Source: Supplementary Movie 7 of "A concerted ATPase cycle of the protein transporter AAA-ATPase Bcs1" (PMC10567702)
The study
The authors use high-speed atomic force microscopy (HS-AFM) to study purified mouse Bcs1, a seven-subunit transmembrane ATPase that carries a folded protein across the inner mitochondrial membrane. The protein, made in Pichia yeast, is reconstituted at high density into soy polar lipid membranes, which are laid on mica and scanned in buffer at ambient temperature.

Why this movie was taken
It shows the matrix-facing side of Bcs1 with ATP present; other movies show it without nucleotide, with ADP or with ATPγS. The ATP concentration for this movie is not given (the study used 0.25 to 200 µM). There are no cells and no fluorescent label: the image is surface topography, and brighter means higher. Single panel, 100 nm wide, 300 × 300 pixels, 1 frame per second; the printed clock runs from 1 s to 121 s. Scale bar 20 nm. What the white area around the patch is, is not stated.

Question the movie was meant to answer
With ATP present, does the matrix surface of individual Bcs1 complexes change over time, and if so, how?

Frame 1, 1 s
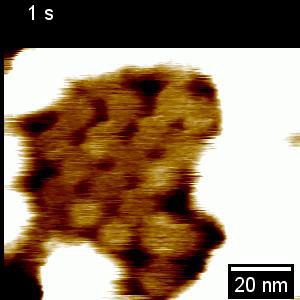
Bcs1 is a ring of seven identical subunits in the inner mitochondrial membrane. Each subunit contributes a transmembrane helix, a middle domain and a matrix-facing AAA ATPase domain. From other work, the ring takes the already folded Rieske iron-sulfur protein from the matrix and delivers it across the membrane for assembly into complex III. Structures show a matrix vestibule that is wide in the nucleotide-free and ADP states and contracts with an ATP analogue, which suggests that ATP binding and hydrolysis reshape the ring to move cargo without leaking ions. No substrate is mentioned here, so the experiment probes the ATPase rings' own motion, read as height changes at their matrix surface.

At 1 s the complexes sit crowded together in one patch, as blunt protrusions roughly 10 nm across, in places about 11 nm apart. They do not all stand equally high: several near the lower edge and a few in the interior rise above their neighbours. The rings may therefore occupy different nucleotide states, though fixed differences in seating or membrane height would look the same in one frame. The small depressions could be central openings or gaps between rings; individual subunits are not resolved. Only later frames can show whether any complex switches height.

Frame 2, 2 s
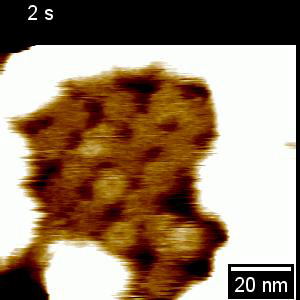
Individual Bcs1 rings change height within about a second while their neighbours do not, so at least part of the height difference seen at 1 s is dynamic. A tall ring near the lower left edge has dropped to the level of the low rings around it, and the adjacent ring toward the interior, about 13 nm away, has risen. A ring in the right interior that stood tall has also become lower. A left-interior ring stays high, but on one side only, so it need not be in the same raised state as the others. The patch shears slightly with drift, but that cannot raise one ring and lower the next.

Each changed protrusion seems to shift as a whole, which would fit subunits moving together, though they are not resolved. Probably the rings are passing between nucleotide states out of step with one another, but which state is taller cannot be read from this movie. Two neighbours trading places is possible but seems less likely in such a crowded patch.

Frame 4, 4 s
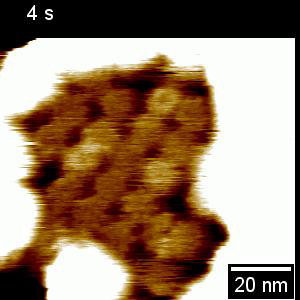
Bcs1 rings keep switching height one by one while holding their places. By 3 s the tall ring in the middle of the patch and the one near the lower edge have sunk to the low level. Over the same second a ring near the upper right edge rises, and it is still tall at 4 s, while a lower-right interior ring that rises with it is already lower by then. Rings in the outer left interior and the right interior rise only between 3 and 4 s, so there is no common rhythm. The gaps around these rings persist, which argues against neighbours trading places and favours conformational change within each heptamer.

The raised upper-right ring shows a faint central dip at 4 s, perhaps the mouth of its vestibule. The larger persistent pits therefore look more like gaps between rings than pores. Its whole outline stands high, consistent with concerted subunit movement, although a sequential change faster than one frame would look the same. Asynchronous ATP binding and hydrolysis probably drive the switching, but thermal fluctuation is not excluded without the nucleotide-free comparison.

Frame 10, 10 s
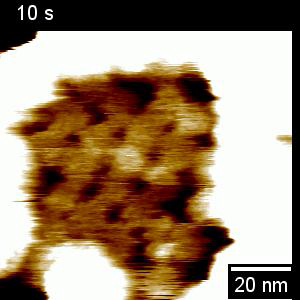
Bcs1 rings continue to switch independently, and several of their raised states are brief. The raised upper-right ring has sunk by 5 s, after about two seconds up, and the tall outer left-interior ring also drops. The right-interior ring sinks more gradually, leaving most of the interior low at 6 to 7 s. By 8 s a ring in the lower-right interior rises together with others in the centre and lower left. The lower-right one stays up at 9 s, when its centre seems slightly dipped, and is down by 10 s. The central ring instead remains raised and is taller still at 10 s, when the neighbour of the first upper-right ring also stands high.

A low interval followed by several rises could hint at coupling, but the rings fall at different times, so chance is enough. Unequal dwell times would fit random ATP binding, hydrolysis or product release. The protrusion at the lower right stays comparatively high, so some height differences may be long-lived or fixed. Edge distortion at 10 s makes the enlarged gaps there unsafe to read as protein movement.

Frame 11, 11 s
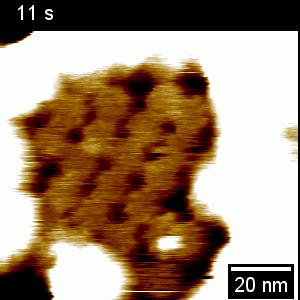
Most Bcs1 rings are now in the low state. The central ring, raised since 8 s, has dropped within a second, and so has the upper-right ring that stood tall at 10 s, leaving only a faint ridge. The left-interior ring keeps a small high spot on one side, as it has since the start, while the rest of its surface is low. Two rings falling in the same interval need not be coupled, since their rises were not tied together. Pits persist around both, again fitting collapse of the ring's matrix surface rather than departure of the complex, probably as nucleotide state changes.

The lower-right protrusion does the opposite and now exceeds the displayed height range over about 8 by 5 nm, so its height is not simply fixed. A rise beyond that of the switching rings may be an unusual conformation, but loosely bound material on top is also plausible. The patch margin on the right is back where it stood at 9 s, so its shift at 10 s was a scan distortion and says nothing about Bcs1.

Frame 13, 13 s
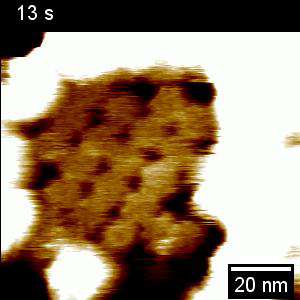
Two Bcs1 rings now enter the high state after the mostly low interval. The right-interior ring is only slightly raised at 12 s, then clearly stands above its neighbours by 13 s, with the pits around it still in place. A ring at the lower edge, next to the lower-right protrusion, also rises between 12 and 13 s. The right-interior site has now been high, low and high again, which supports reversible conformational change in a resident complex, probably as it binds or hydrolyses ATP. Two rises within one second are too few to show coupling.

The lower-right protrusion loses its off-scale peak: the peak narrows at 12 s and leaves a smaller ridge at 13 s, while the protrusion beneath persists. The extra height was therefore transient, consistent with loosely attached material leaving or a rare conformation relaxing.

Several upper-left rings look lower together at 13 s, but a tilt in the height baseline could produce this, so I would not call it concerted switching.

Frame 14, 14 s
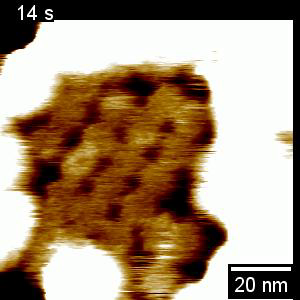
Bcs1 rings have exchanged roles across the patch within a second. The right-interior ring and the ring at the lower edge, both tall at 13 s, are now level or nearly so with their neighbours, so each high state lasted only a second or two. Meanwhile the outer left-interior ring and one near the top edge rise clearly, and a ring between centre and upper right rises slightly. The surrounding pits stay in place, so resident heptamers are again changing shape, probably as they bind ATP or hydrolyse it and release products. The outer left-interior ring, which was also high at 4 s, has a raised rim around a slightly lower centre, perhaps its vestibule mouth, though subunits remain unresolved. Two falls alongside two separate rises still fit independent cycling.

The upper-left rings are no longer lower as a group, supporting a baseline shift at 13 s.

Streaky material now occupies part of the deep gap beyond the lower-right protrusion. It could be a mobile complex or loose material, so I would not count it as a conformational change.

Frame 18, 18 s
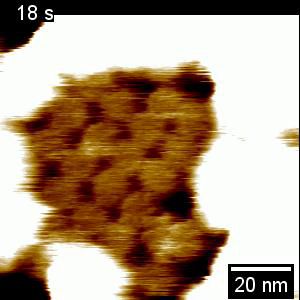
Bcs1 rings keep rising and falling on separate schedules, and by 18 s most of the patch is low again. The outer left-interior ring sinks by 15 s as its neighbour toward the top edge, the left-interior ring, rises, then that one falls by 16 s. The top-edge ring stays up from 14 to 16 s and drops by 17 s, so its high state lasts longer. At 16 s the ring between centre and upper right stands tall for about one frame, the right-interior ring rises more modestly, and the lower-edge ring is up at 16 and 17 s. At 17 s an upper-right ring rises with a complete rim around a central dip, the best evidence here for an intact heptamer lifting around its vestibule mouth, and it is low by 18 s. This unequal timing fits independent, probably ATP-driven cycles, although adjacent rings rising in succession could hint at weak coupling.

The lower-right protrusion goes off scale again at 15 and 16 s, then relaxes. Recurrence at the same site makes one-off debris less likely; repeated binding or an unusual conformation remains possible.

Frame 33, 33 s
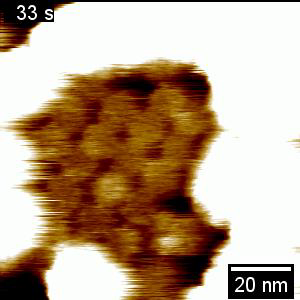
Bcs1 rings go on cycling between low and high states at fixed sites, and several now repeat the switch. At 19 s a lower-left ring stands up as a full disc while the central ring is also raised. By 26 s that lower-left ring is up again beside a lower-right interior ring with a clearly dipped centre. The central ring is high at 25 s, low by 26 s, high again at 30 and 31 s and low by 32 s, as expected of a resident heptamer turning over, probably through successive rounds of ATP binding and hydrolysis. The lower-edge ring drops at 24 s, then stays high from 25 to 29 s, an unusually long dwell beside the one-second rises elsewhere. The top-edge ring is up at 29 and 30 s.

At 31 s the central ring, the left-interior ring and the latter's outer neighbour stand high together. By 33 s all three have sunk, while an adjacent ring below them stands up as a complete disc about 10 nm wide. Such clustering revives the possibility of weak coupling, but one instance could be chance.

The lower-right protrusion peaks again, most strongly at 27 s, and is back within the height range by 33 s, further weakening the one-off debris explanation without distinguishing repeated binding from conformational change.

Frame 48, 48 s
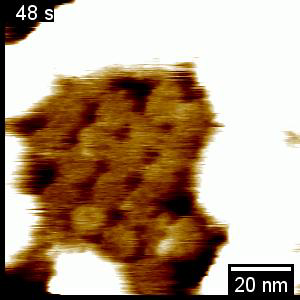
Bcs1 rings keep cycling independently, and the sites that rise are now mostly scattered rather than clustered. The disc raised at 33 s is level with its neighbours by 35 s. The lower-edge ring is high from 36 to 39 s, with a dipped centre at 38 s, when one near the top edge and an outer right-interior ring, about 10 nm from the right-interior ring of earlier notes, also stand high. The left-interior ring is tall at 39 s, the central ring at 40 s. By 41 s the top- and lower-edge rings have sunk while the central and an upper-right ring are up. The left-interior ring returns at 43 s and, after a mostly low spell, again at 47 s with the upper-right ring. This spread weakens the hint of neighbour coupling from 31 s and fits stochastic, probably ATP-driven turnover in each heptamer, with high states from one to about four seconds.

At 48 s a lower-left ring stands up as a complete rim around a shallow centre, again suggesting that the subunits lift together around the vestibule mouth.

The deep gap now exposed at the left margin, as off-scale material recedes, probably reflects patch-edge rearrangement, not Bcs1 cycling. The lower-right protrusion stays bright but within the height range.

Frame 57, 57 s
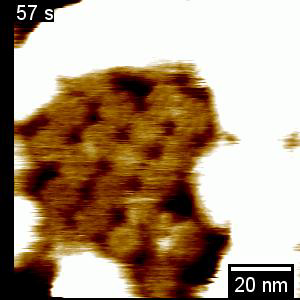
Bcs1 rings keep switching independently, and at 52 s three heptamers stand high in the same frame. The lower-left ring that stood up as a complete rim at 48 s is level within one second. The left-interior and an outer upper-right ring are high at 49 s and low by 50 s. At 52 s the left-interior ring returns as a tall disc beside the raised central ring, while a ring near the left edge, more than 20 nm away, stands up with an intact rim around a dipped centre. All three are down by 53 s. The first two are neighbours and the third is not, so the coincidence does not require coupling. The outer right-interior ring then rises at 53 s and is mostly down by 54 s, and a lower-right interior ring stays moderately raised from 54 to 57 s. By 57 s the lower-edge ring rises modestly as a full disc, which adds another reversal at a known site and fits repeated, probably ATP-driven turnover in each heptamer.

The left-interior ring keeps its small high spot on one side after the broader surface drops. That could be one or a few subunits held up, which would qualify the concerted picture, but adhering material or a fixed irregularity is equally possible.

The lower-right protrusion stays high throughout, unlike the brief high states.

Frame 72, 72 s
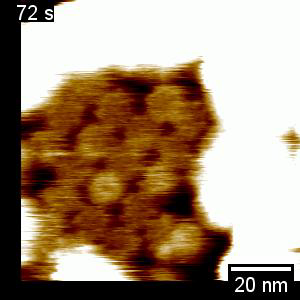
Bcs1 rings keep switching, now with clear overlaps, and the left-interior ring shows that its lasting high spot does not block the switch. The lower-edge ring is level by 58 s. The left-interior ring lifts as a complete disc at 62 s and stays up until 64 s, while its central neighbour rises at 63 s and stays up until 65 s. The two high states overlap but start and end a second apart, so they may be loosely coupled or coincident. With the left-interior ring low again at 65 s only the spot is left, which fits an asymmetric low state or a local irregularity better than a stalled ring.

At 66 and 67 s the left-interior ring is raised only in streaks, perhaps switching while the tip crossed it, and its neighbour toward the top edge lifts at 67 s. Both are low at 68 s, when the outer right-interior, lower-edge and a left-edge ring are up together although far apart. The central ring is up at 69 s. By 72 s the ring that formed the disc at 33 s stands high again, rim intact, with the right-interior ring modestly raised, as expected of repeated ATP-driven turnover.

The lower-right protrusion, strongly off scale at 63 s, is now broadly raised without that peak.

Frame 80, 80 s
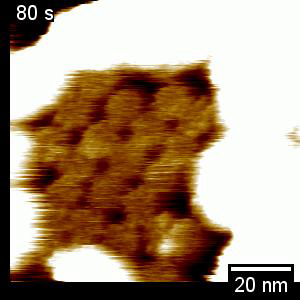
Bcs1 rings continue to switch mostly one at a time, and the ring that stood as a disc at 72 s now goes through a full reversal within five seconds. It is level with its neighbours at 73 s, still low at 76 s, tall again at 77 s and down by 78 s. Pits flank it throughout, as expected of a resident heptamer returning to the same raised state, probably with a new round of ATP binding and hydrolysis.

Around it, the outer right-interior ring is raised at 73 s, the top-edge ring forms a tall disc at 74 s and is down by 75 s, and the central ring rises at 76 s, then sinks as the disc ring lifts. That last sequence between neighbours could suggest coupling, but the disc ring also switches while the central ring is low, so chance is enough. A lower-left ring is raised in part at 79 s. By 80 s nearly all rings are low, with only streaky height over the right interior, perhaps a brief or partial switch.

The lower-right protrusion just regains a small off-scale peak, so this feature comes and goes at one site.

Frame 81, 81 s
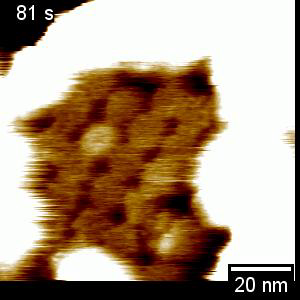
One Bcs1 heptamer, probably the left-interior ring, goes from slightly raised at 80 s to a full disc about 10 nm across at 81 s, while its immediate neighbours stay low. Its rim is complete around a faintly lower, uneven centre, and the pits flanking it stay put. The whole matrix surface therefore seems to lift within about a second, fitting concerted subunit movement, probably driven by a change in ATP occupancy, though steps faster than a frame would be missed.

The right-interior ring, only streaky at 80 s, is now more evenly but modestly raised, so the streaks may have marked the start of a switch. Its height stays below the left-interior disc, which could mean an intermediate state or unequal seating in the membrane. Low rings lie between the two, giving no sign of a change spreading from neighbour to neighbour.

The lower-right peak persists. The gap at the left margin looks shallower, but the ragged edge there makes protein movement uncertain.

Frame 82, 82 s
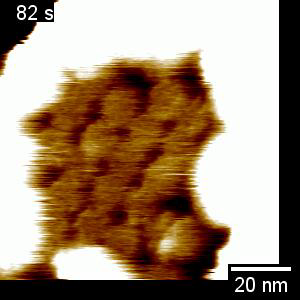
The left-interior Bcs1 heptamer has dropped out of the high state within about a second. The disc seen at 81 s is nearly level with its neighbours at 82 s, leaving only a modest high spot on its outer, lower side. The pits flanking it remain, so the ring has probably collapsed in place rather than left. Slightly raised at 80 s, fully up at 81 s and down at 82 s, it spent only a second or two in the high state, probably one ATP-driven excursion, though one event cannot show which step ends it. The leftover spot resembles the one seen after its earlier falls, so it fits a recurring asymmetry of this ring's low state or a local irregularity.

The right-interior ring stays modestly raised and streaky, without forming a disc, and no neighbour clearly rises as the left-interior ring falls, giving no sign of a handover between rings. The lower-right peak persists.

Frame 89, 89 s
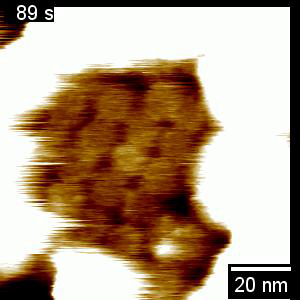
Bcs1 heptamers now repeat their excursions within a few seconds, rising almost one at a time. The central ring stands up at 83 s and is low at 84 s, when the right-interior ring is raised in streaks, as it remains to 86 s. The left-interior ring, down since 82 s, forms a tall disc again at 85 s and is low by 86 s; at 87 s its neighbour toward the top edge is a clear disc. That one is level by 88 s, as the central ring returns and stays up through 89 s.

Gaps of about four to five seconds between rises at the left-interior and central sites probably reflect successive ATP turnovers, with nucleotide binding or release perhaps setting the wait. Rises in adjacent rings could suggest a relay, but the order follows no consistent path, so independent cycling remains adequate.

At 89 s a left-edge ring looks raised, though streaks near the ragged edge make this less secure. The lower-right peak persists and is broader off scale, apparently outside this rapid cycle.

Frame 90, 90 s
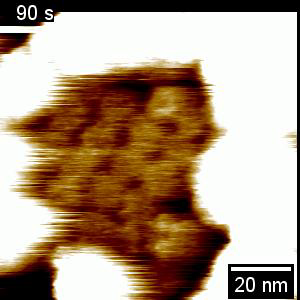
Two Bcs1 heptamers about 23 nm apart change in opposite directions within a second. The central ring, high at 88 and 89 s, has sunk level with its neighbours, while an upper-right ring, barely raised at 89 s, now stands clearly above the rings around it. The pits beside both stay in place, so resident complexes are again changing shape, probably as ATP binds or is hydrolysed and products leave. At roughly two ring spacings, with no raised disc between them, the pair gives no sign of a direct handover.

The upper-right ring is uneven, highest on its inner and lower parts, without the full rim seen in other rises. It may have been caught mid-switch as the tip passed, or its subunits may not all stand equally high.

The lower-right protrusion has lost its off-scale peak, leaving two modest ridges. That peak can therefore vanish as fast as a ring switches, although its slow history still sets it apart.

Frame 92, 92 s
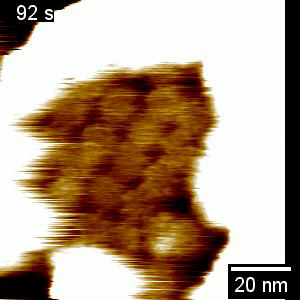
Bcs1 heptamers continue brief, separate excursions, and the upper-right ring may be flickering faster than the frame rate. Clearly tall at 90 s, it appears at 91 s as alternating high and low streaks, mostly over its upper part, and by 92 s it is almost level. Its neighbours in the same scan lines lack such strong streaks, so the ring probably switched, perhaps more than once, as the tip crossed it. Unstable tip contact remains possible. This also favours mid-switch capture as the reason for its uneven outline at 90 s.

The lower-edge ring, low at 90 s, rises as a nearly complete disc about 10 nm wide at 91 s and is down at 92 s, fitting another short, probably ATP-driven conformational change at a site that has switched before. A rise at the left edge at 92 s is less secure.

The lower-right protrusion regains a small off-scale peak at 91 s, alongside the lower-edge ring's rise, and at 92 s is still high though barely off scale. One shared second is too little to link the two.

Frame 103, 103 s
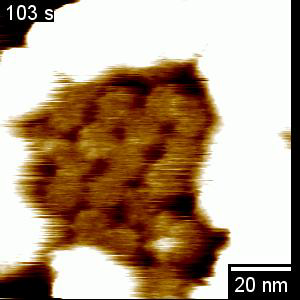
Bcs1 heptamers pass from a quiet spell into overlapping excursions, then return mostly to the low state. A lower-left ring is raised at 93 s, and nearly all rings are level at 94 s. The central ring stands tall at 96 s, is down at 97 s, tall again at 98 and 99 s and low by 101 s. A return within two seconds, with its flanking pits in place, shows one resident complex repeating the change. Reported turnover in solution is below about one ATP per heptamer per second (PMC11143374), so so quick a repeat may involve ATP binding and release rather than hydrolysis in all seven subunits.

At 99 s an upper-right ring and the lower-edge ring are tall too. The three are more than 20 nm apart with low rings between them, so independent cycling explains their coincidence. At 100 s the top-edge ring forms a full disc as the outer right-interior ring rises, and both are down by 101 s. The lower-edge ring stays up from 99 to 102 s. The right-interior ring rises at 101 s and looks streaky at 96 s and 103 s, perhaps switching as the tip crosses.

The left-interior ring keeps its one-sided high spot at 103 s. The lower-right peak narrows at 101 s and broadens again by 103 s, still unexplained.

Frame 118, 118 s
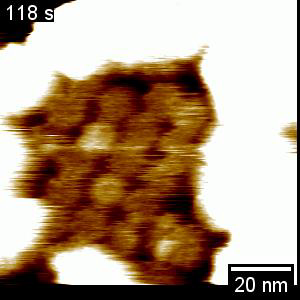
Bcs1 heptamers keep switching independently, now with some longer high states. The outer upper-right ring is tall from 105 to 108 s and low by 109 s, whereas a left-edge ring tall at 105 s is down by 106 s, so similar sites can hold the high state for quite different times. The outer right-interior ring rises in streaks at 108 s, and the right-interior ring then stays moderately raised from about 108 to 117 s, lower and less uniform than a full disc. The upper-right ring lifts at 114 and 115 s. No consistent path runs between neighbours.

The ring that formed a disc at 33, 72 and 77 s completes another repeat: high at 113 s, level with its neighbours by 114 s, and a disc about 10 nm wide with a complete rim at 118 s. Its return to the same shape fits a resident complex cycling, probably through successive rounds of ATP binding and hydrolysis.

The left-interior ring is also tall at 118 s, about 17 nm from the disc ring. A scan disturbance cuts across its lower side, so its uneven outline should not be read as subunit asymmetry. The lower-right peak persists in varying size, still unexplained.

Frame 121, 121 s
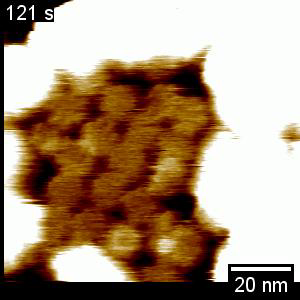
Bcs1 heptamers end the recording as they began, each switching on its own schedule at a fixed site. The left-interior ring falls first, keeping only its one-sided high spot from 119 s. That spot is also present after an undisturbed scan, so it is not caused by the disturbance at 118 s. The disc ring holds its complete rim through 119 s and is level with its neighbours by 120 s, with the flanking pits still there. The outer right-interior ring rises at 119 s, with its inner neighbour partly raised, and height remains there to 121 s, a longer and less uniform high state. At 121 s the lower-edge ring lifts within a second into a full disc about 10 nm wide with a slightly lower centre.

The movie therefore shows reversible lifting of individual matrix surfaces, mostly as whole rings and without a consistent path between neighbours. One or two rings of about fourteen are high in a typical second, so the low state dominates. ATP turnover probably drives the switching through concerted subunit movement, but that needs the other nucleotide conditions and faster imaging to establish. The lower-right peak remains unexplained.

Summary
Bcs1 is a seven-subunit AAA-ATPase that, from other work, moves the folded Rieske protein from the matrix across the inner mitochondrial membrane. Here its rings work without any stated substrate, crowded about 10 to 14 nm apart, and their matrix surfaces alternate between a low and a high state while the surrounding gaps persist. The low state dominates: of fourteen rings followed, one or two are high in a typical frame, and each is high roughly a tenth of the time. Two or more are up together in about four frames in ten (three at 52 s, for example). About three quarters of the high states fill a single frame, so they may be shorter than a second; the longest last four or five seconds (lower-edge ring, 25 to 29 s; outer upper-right ring, 105 to 108 s). Sites switch repeatedly: the central ring at 25, 30 to 31, 76, 83, 88 to 89 and 98 to 99 s; the disc ring at 33, 72, 77, 113 and 118 s. Raised rings often show a complete rim around a dipped centre, whereas low rings are flat. ATP binding and hydrolysis probably drive this, but nucleotide state is not visible.

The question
Yes. With ATP present, individual matrix surfaces rise and fall reversibly, mostly as whole rings: 1 to 2 s, 52 to 53 s, 80 to 82 s (left-interior ring), 90 to 92 s (lower-edge ring) and 113 to 118 s show it best. Neighbours are high together, or follow one another, no more often than chance predicts, so the rings act independently. The mechanism is only partly answered. Intact rims at 17, 26, 48, 52 and 118 s support concerted movement, but subunits are unresolved and sequential steps faster than a frame would be missed. In the companion movies, nucleotide-free and ADP rings have an open centre, ATPγS complexes are flatter discs, and most lack the brief upward bursts seen here. The high, dipped state is therefore probably nucleotide-free or ADP-like and the low, flat state ATP-like. Cryo-EM during hydrolysis likewise found about 95% of selected particles in the ATP form and 5% in the apo/ADP form, without intermediates (PMC11143374). The movie alone does not prove this assignment.

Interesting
First, the left-interior ring carries a one-sided high spot from 1 s to the end whenever it is low, yet still lifts as a full disc (52, 62, 81, 85 s). Some subunits may stay raised, or the site may be irregular; confidence is high in the spot, low in the cause. Faster scans, averaging and hydrolysis-dead subunits could test it.

Second, an off-scale peak on the lower-right protrusion comes and goes (absent at 1, 13, 33 and 90 s; strong at 11, 15 to 16, 27, 63 and 89 s). A similar off-scale spot sits on one protrusion in the nucleotide-free and ADP movies, so it need not depend on ATP turnover; loose protein or an irregular complex is more likely. Washing, lower tip force and added Rieske protein would help.

Third, timing. The central ring returns within two seconds (96 to 98 s) and some rings appear as alternating streaks (upper-right at 91 s, right-interior at 80 and 103 s), suggesting sub-second flicker, while reported turnover is under one ATP per heptamer per second (PMC11143374). Some excursions may thus be ATP binding and release, not full hydrolysis. Confidence is moderate, since unstable tip contact could mimic streaks and conditions differ. Repeated line scans over one ring, at several ATP concentrations and without nucleotide, would separate these.

